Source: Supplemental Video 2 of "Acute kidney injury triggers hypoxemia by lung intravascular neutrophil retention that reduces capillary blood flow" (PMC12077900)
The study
The authors cause acute kidney injury (AKI) in mice by clamping both kidneys' blood supply for 20 min and then releasing it, and study what monocytes and neutrophils do in the lung, and whether lung blood flow and oxygenation are affected.

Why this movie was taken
It is the AKI condition, filmed about 2 h after surgery; a separate movie shows a sham-operated control. Intravital two-photon imaging through an opened chest in a live, ventilated, isoflurane-anaesthetised Ccr2-gfp/+ mouse. Single panel. Green: GFP in CCR2+ (classical) monocytes. Red: neutrophils, labelled by injected PE anti-Ly6G antibody. White: injected 1 µm fluorescent beads, used to assess blood flow. Purple: injected 655 nm quantum dots marking the lung capillary circulation. The printed clock (min:s.ms) runs from 0:00.000 to 0:25.244. The methods give 300 ms per frame, but the file has 250 frames, about 0.1 s apart by the clock; the reason is unclear. Scale bar 100 µm (stated for the matching figure and the sham movie).

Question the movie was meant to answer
2 h after AKI, where are the neutrophils and monocytes in the lung relative to the vessels and to each other, and how do they and the beads move, if at all?

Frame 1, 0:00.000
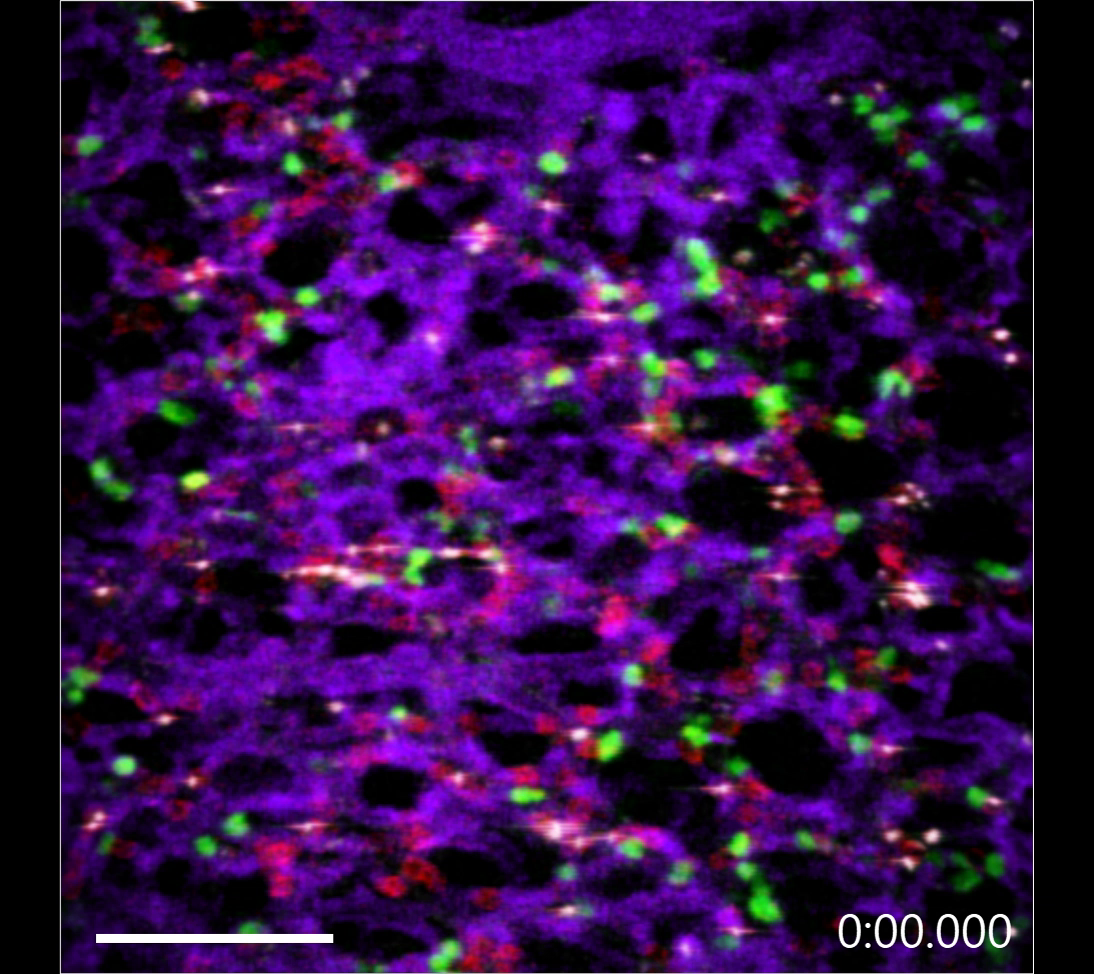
This is the alveolar surface of a living lung, where blood crosses a dense capillary mesh wrapped around air spaces to exchange gas. Quantum dots in the plasma mark that mesh and a few wider vessels, while the alveolar air spaces stay unlabelled. Lung capillaries are known to be about as narrow as a leukocyte or narrower, so neutrophils and monocytes must deform to pass, and even a healthy lung holds a marginated pool of them. Stiffer or stickier cells could lodge and obstruct flow. The recording tests whether that happens two hours after kidney ischaemia, with the beads as flow tracers.

Both leukocyte types are already abundant. CCR2+ monocytes appear as compact GFP-filled bodies, and neutrophils often as rings, as expected of a surface Ly6G label. Most lie in the capillary-rich walls between alveoli, singly or in loose clusters, and several monocytes touch neutrophils. The broad vessels hold comparatively few. Many beads sit among these cells, some right beside neutrophils, perhaps held up there. However, one optical plane cannot prove contact, and a single frame cannot separate arrested from passing cells or beads. Nor can it show that these numbers exceed normal; that needs the sham movie.

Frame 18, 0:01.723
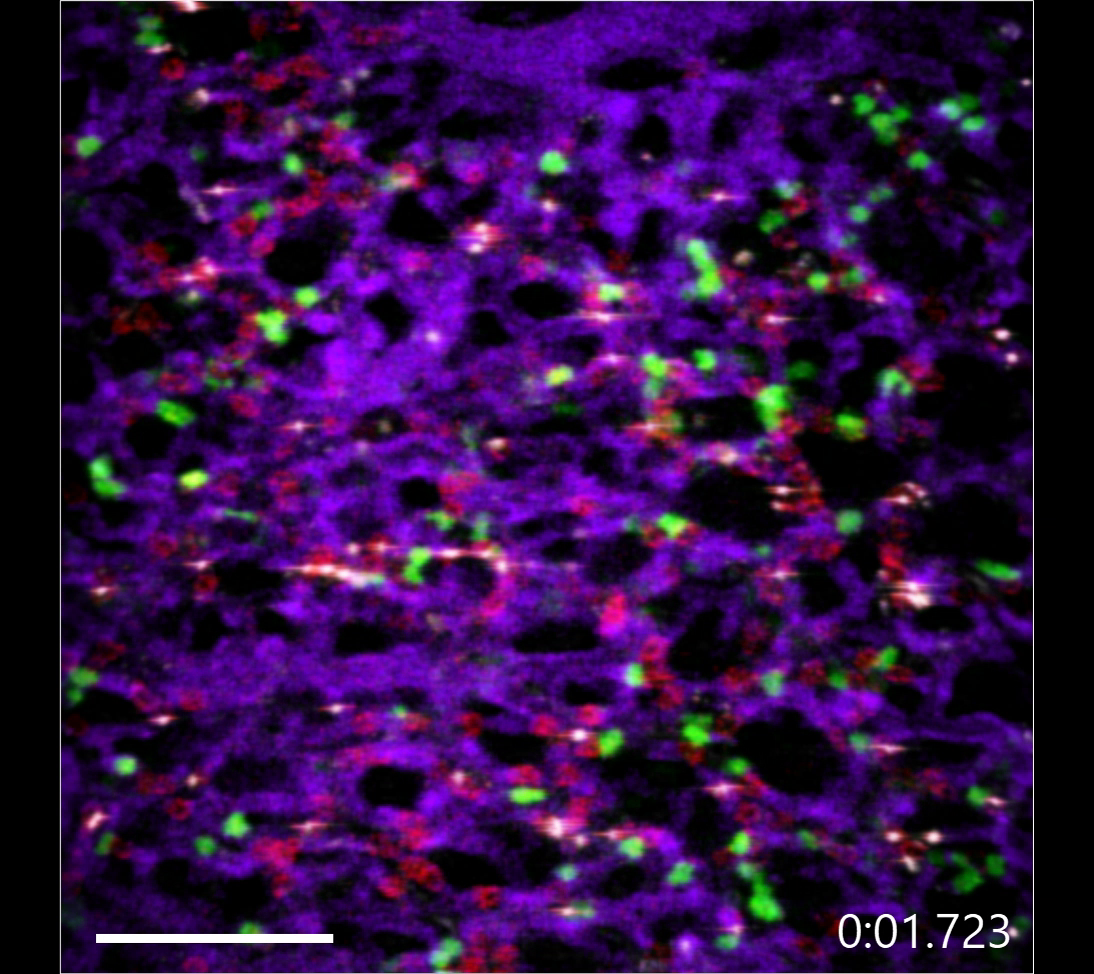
The lung's capillary bed is holding most of its leukocytes in place, but at least one passage still lets a cell move. Nearly all neutrophils and monocytes, singly and in mixed clusters, keep their positions between alveoli over 1.7 s. Most beads stay put too, including those beside neutrophils, so they were not just caught in transit. This strengthens the idea of local hold-up, though leukocytes in a healthy lung also pause for seconds.

Near the centre, one monocyte leaves its site within about 0.3 s, stretches, and reaches a stationary monocyte near neutrophils, having travelled roughly 20 µm. Active crawling covers micrometres per minute, so blood pressure probably pushed it. Its stretched shape fits squeezing through a capillary, but motion during the scan could also draw it out. The pair briefly looks broader, then about one cell wide again, so one monocyte may have moved on or out of plane. The evenly filled plasma cannot report flow.

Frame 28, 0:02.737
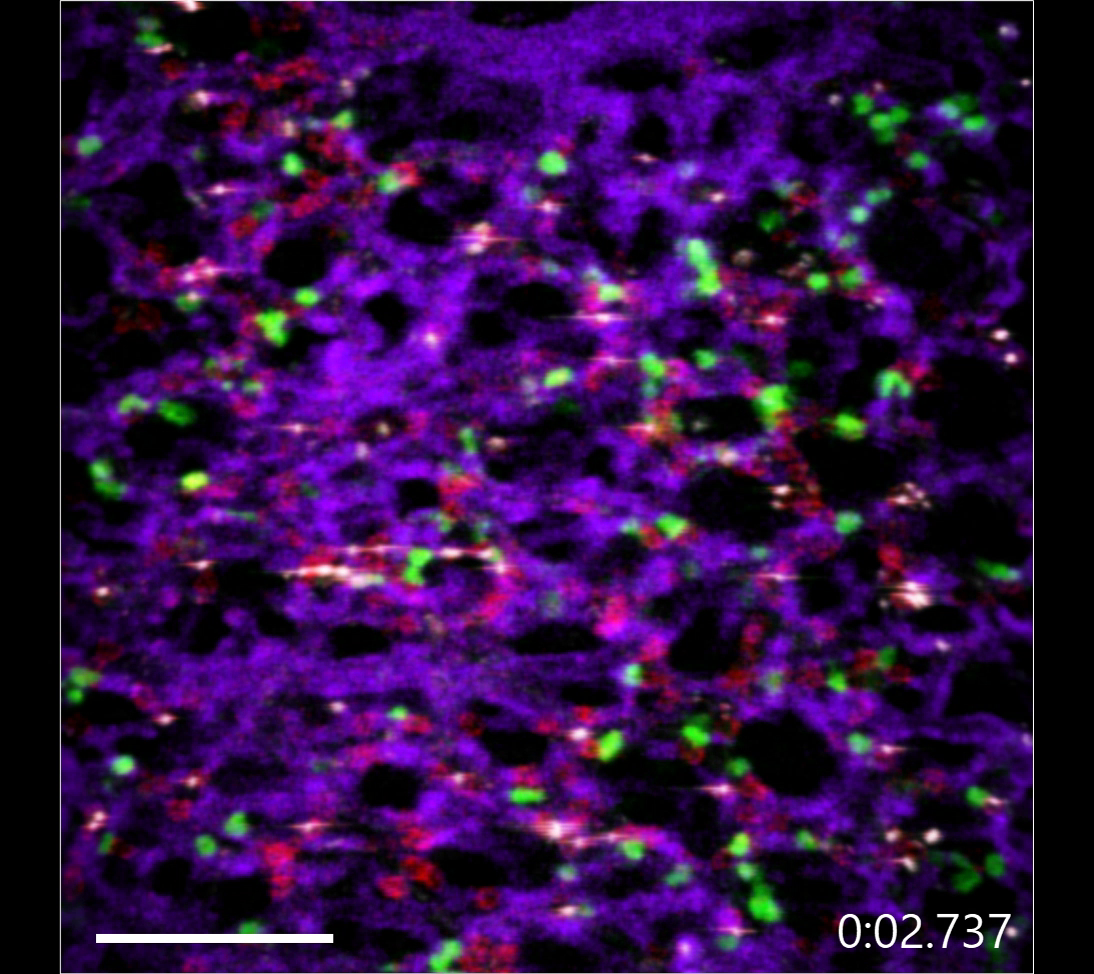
The capillaries keep holding nearly all their leukocytes and beads, but one monocyte now travels along an alveolar wall. Near the left edge, a pale monocyte rounds an air space from about 0:01.9, slides roughly 12 µm in 0.8 s and has slowed beside a stationary monocyte by 0:02.737. About 15 µm/s is far faster than crawling, so blood pressure is probably pushing it through a narrow lumen. Its neighbour stays fixed, so cells close together differ in how freely they move.

A mixed row of neutrophils and beads still lines the alveolar walls near the centre, with a monocyte lodged against it. A 1 µm bead is far smaller than the lumen, so these beads are probably stalled behind lodged cells, stuck to a surface or taken up by a phagocyte. Their stillness alone does not prove that blood flow has stopped there.

The broad vessels still retain few cells, as expected if retention depends on narrow capillaries.

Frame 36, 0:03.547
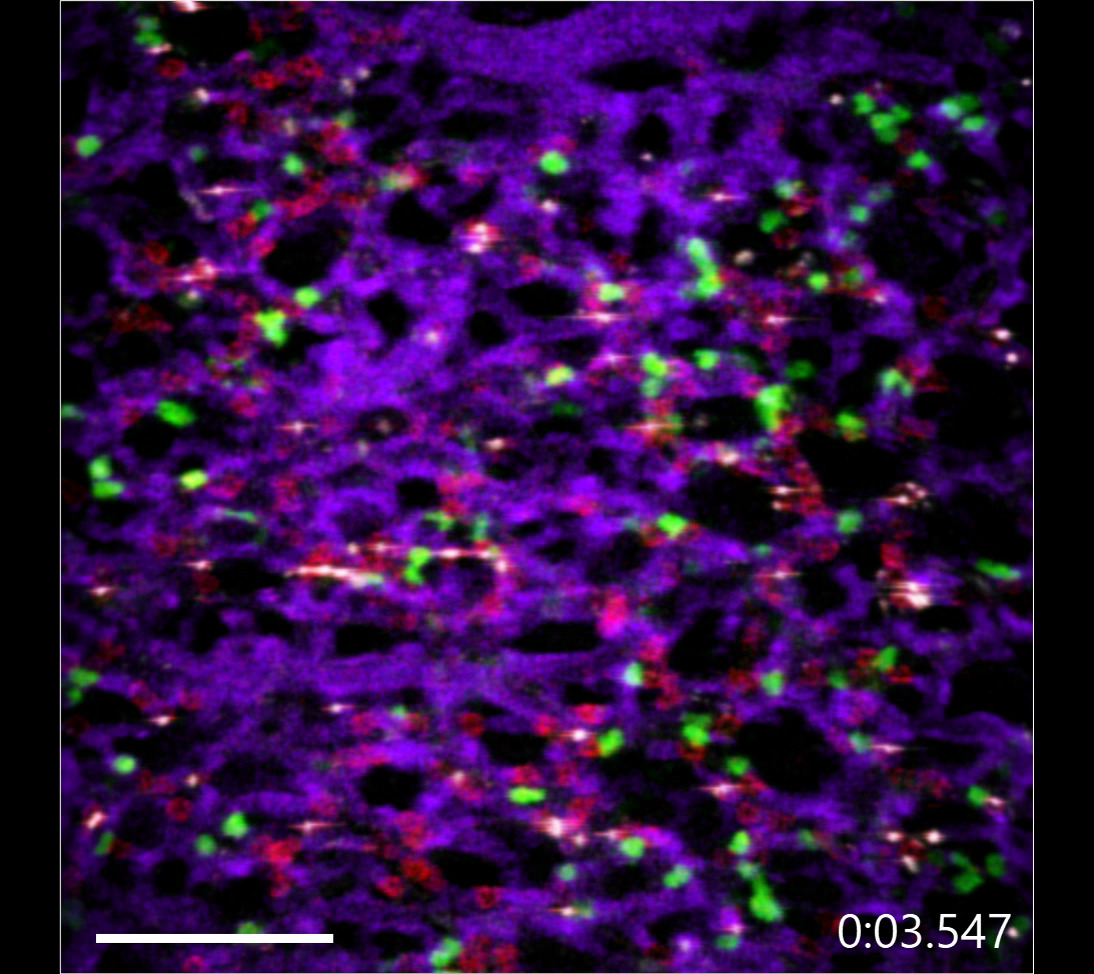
Most of the capillary bed is still holding its cells, but the travelling monocyte slips on, so retention here looks like brief slowing for some cells and longer arrest for others. It lingers beside its stationary neighbour until about 0:02.9, then stretches along the alveolar wall and reaches the border of the field by 0:03.244, roughly 25 µm away. About 14 µm of that passes within 0.1 s, which needs blood flow. The cell then pauses at its new site, while its former neighbour has not moved. Such slow-then-fast travel is what a leukocyte would show on clearing a tight segment, though a change in driving pressure is also possible.

Near the centre, a faint, elongated monocyte dims and brightens several times without leaving its site. Other dim monocytes flicker similarly, probably as small pulses of the lung carry them through the focal plane. The bead-rich row stays in place, so capillaries close together probably differ in how freely they let cells pass.

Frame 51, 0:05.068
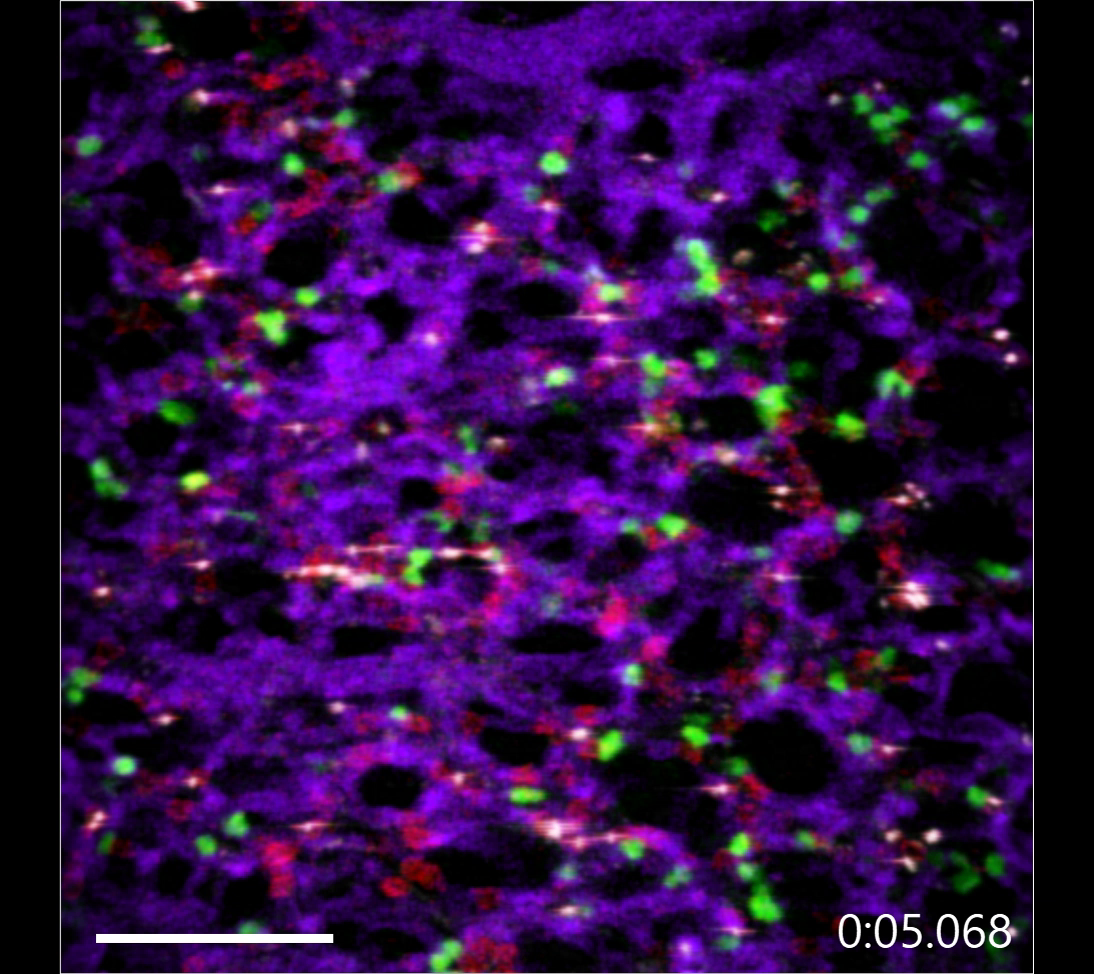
The capillary bed goes on holding most of its leukocytes and beads, yet blood moves several monocytes through it in this interval. The monocyte paused at the left edge fades after about 0:04.5 and is gone by 0:04.7, probably carried on out of view. At 0:04.258 another monocyte emerges between air spaces beside the cluster near the right edge, and by 0:04.562 it has gone about 12 µm to the edge of the field, where it slows. A pale cell also glides along the margin of the upper broad vessel at 0:04.055-0:04.157. These short runs are too fast for crawling, and nearby cells stay where they are, so lung movement cannot explain them.

The faint central monocyte stays at its site and only pulses in brightness, as do several other dim monocytes. That rapid, repeating flicker fits lung pulsation through the optical plane, not cells coming and going. The neutrophils, beads and monocyte in the central row stay together.

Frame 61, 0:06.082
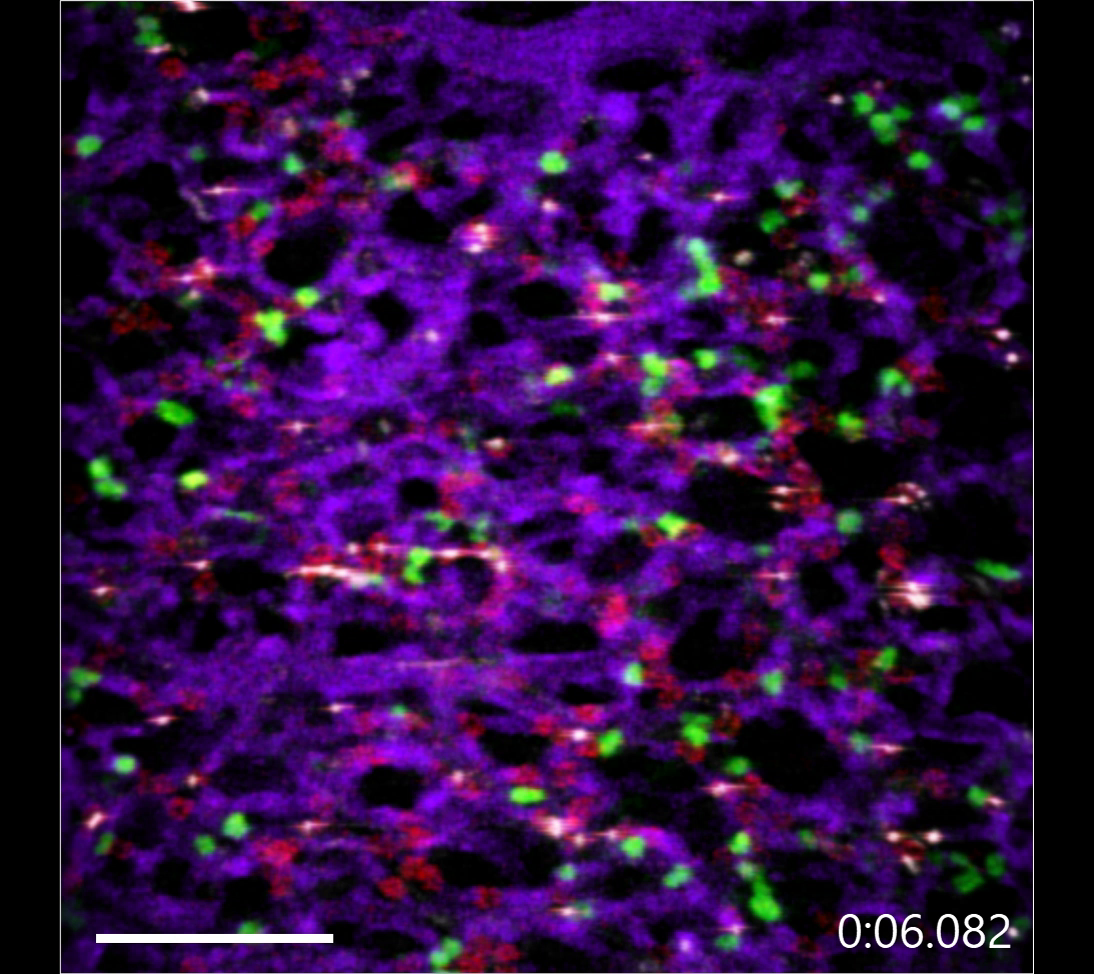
Blood is probably still moving quickly through at least one broad vessel while nearby capillaries hold their cells and beads. At 0:05.981 two short, faint smears lie in the broad vessel below the central neutrophil-bead row. By 0:06.082 a thin streak, about 25-40 µm long, lies roughly 30 µm or more farther along the same vessel, on the side toward the row's right end. It is probably a bead, or perhaps a labelled cell, drawn out during the scan. If smears and streak are one object, it travels at about 300 µm/s or faster, and the pair gives a direction. The row itself, with its lodged monocyte, does not move, which fits local hold-up in a lung that is still perfused, though these capillaries may not be fed by that vessel.

The faint central monocyte goes on pulsing at one site. A pale curved line beside an upper-left alveolus comes and goes similarly but stays in place, so it is more likely a matrix fibre than a travelling bead.

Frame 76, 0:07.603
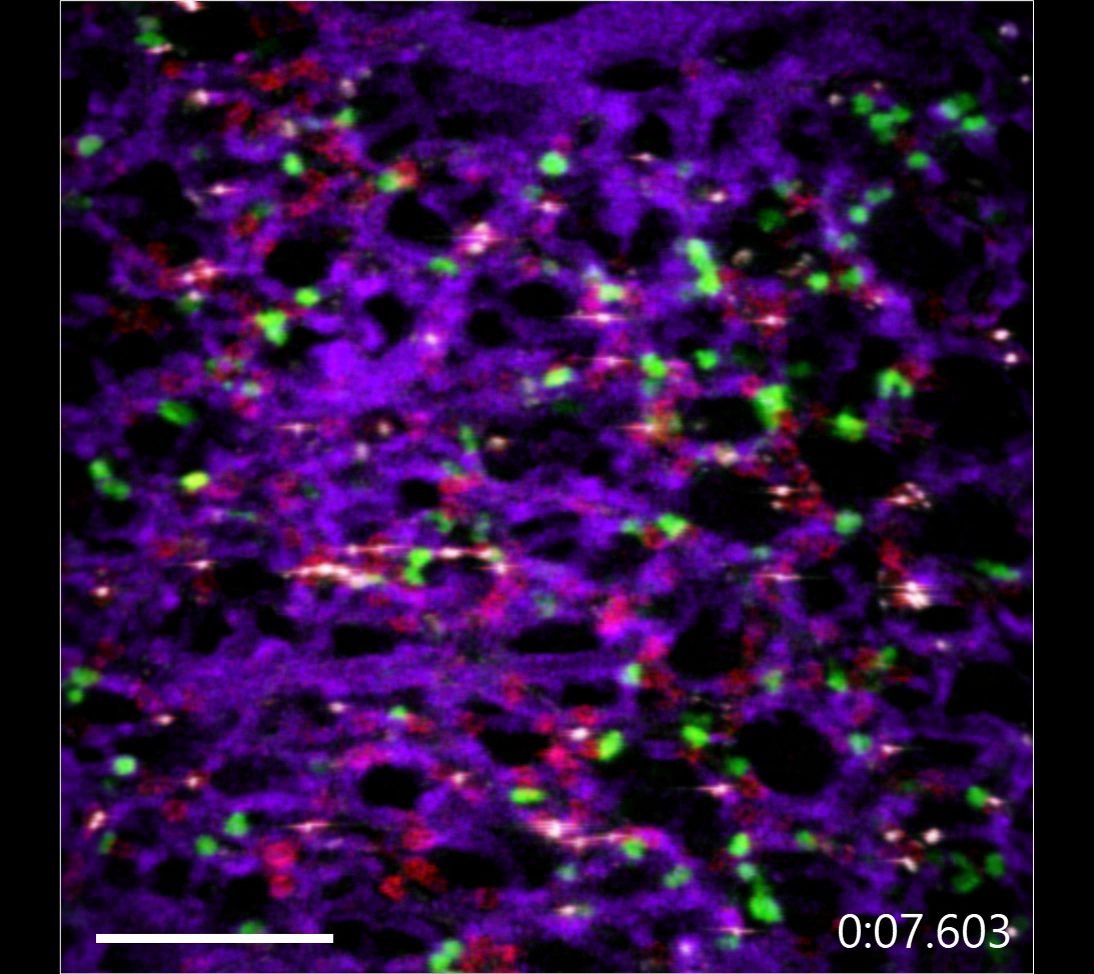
The capillary bed catches a monocyte in passing here, showing that cells can still travel into a lung segment that already holds many. At 0:06.589 a pale smear lies beside a stationary bead in a wider, plasma-rich stretch left of centre. By 0:06.894 an elongated monocyte lies roughly 28 µm farther on, near a cluster of neutrophils and beads. Such speed needs blood flow. The monocyte then rounds up and stays for about 0.7 s, as expected of a cell that has lodged, though adhesion and narrow lumen cannot be told apart.

The streak from the broad vessel can probably be followed too. A bead-like signal appears at successive points beyond the row's right end, covering roughly 100 µm in 0.8 s. It rests in a capillary until 0:07.197 and has moved on by 0:07.4. This links flow in the vessel to flow through neighbouring capillaries. A pale monocyte also pauses for about 0.5 s just below the vessel, then is gone. The central row, with its monocyte, remains held throughout.

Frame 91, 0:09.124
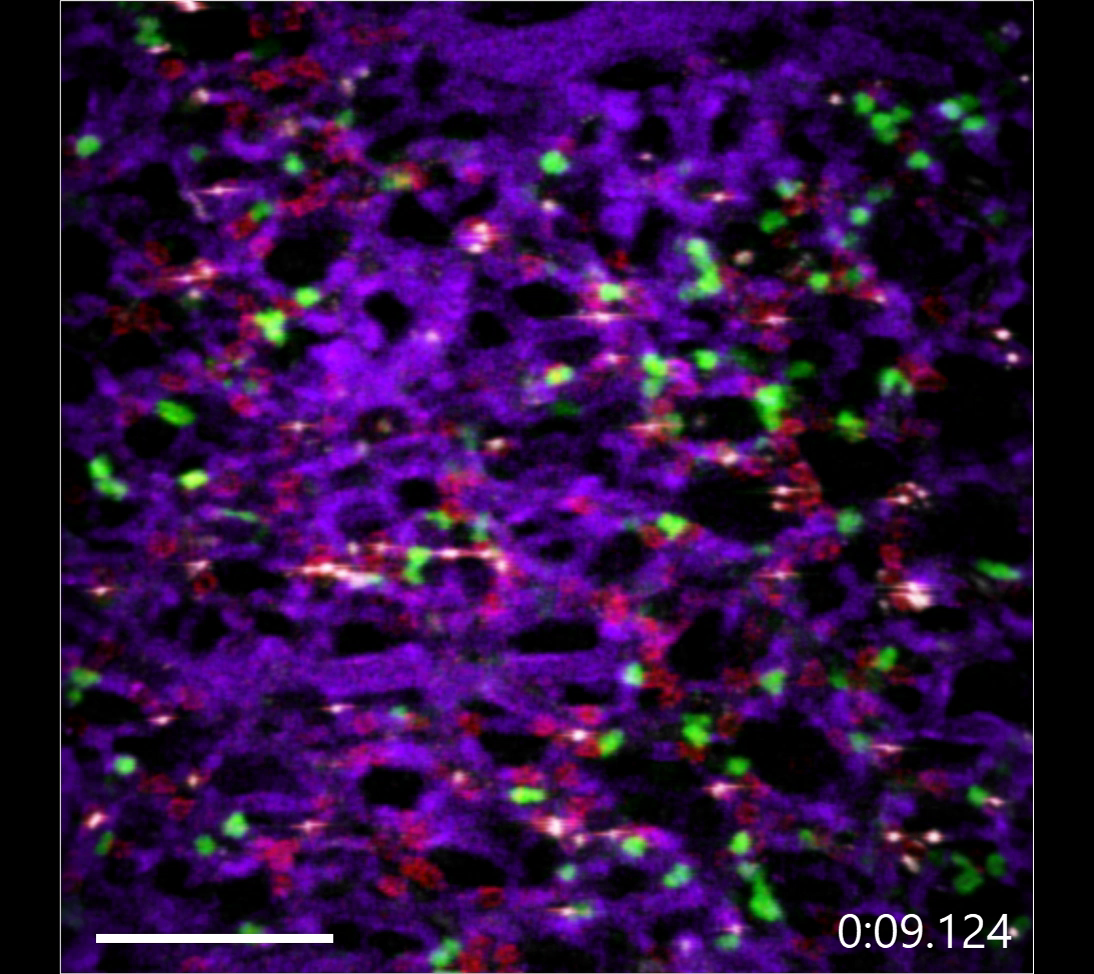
The capillary bed releases the monocyte it had just caught, so that cell was slowed in transit rather than firmly lodged. It leaves the neutrophil-bead cluster left of centre at about 0:07.7 and by 0:07.907 lies roughly 16 µm away, drawn out along the capillary. At 0:08.009 faint smears mark the same course up to about 40 µm farther on, and by 0:08.110 the capillary is empty. Its pause lasted about 0.8 s. Such hop-and-pause travel is expected when blood pressure pushes a leukocyte through narrow segments, and quick release argues against firm adhesion.

A neutrophil does something similar. It has rested for over a second in the margin of the broad vessel below the central row, moves about 16 µm by 0:08.414 and is then gone. Another pale monocyte slips between air spaces in the upper left in about 0.4 s.

The beads and cluster beside the released monocyte stay put, as does the central row with its monocyte, so some passages conduct cells while others hold them.

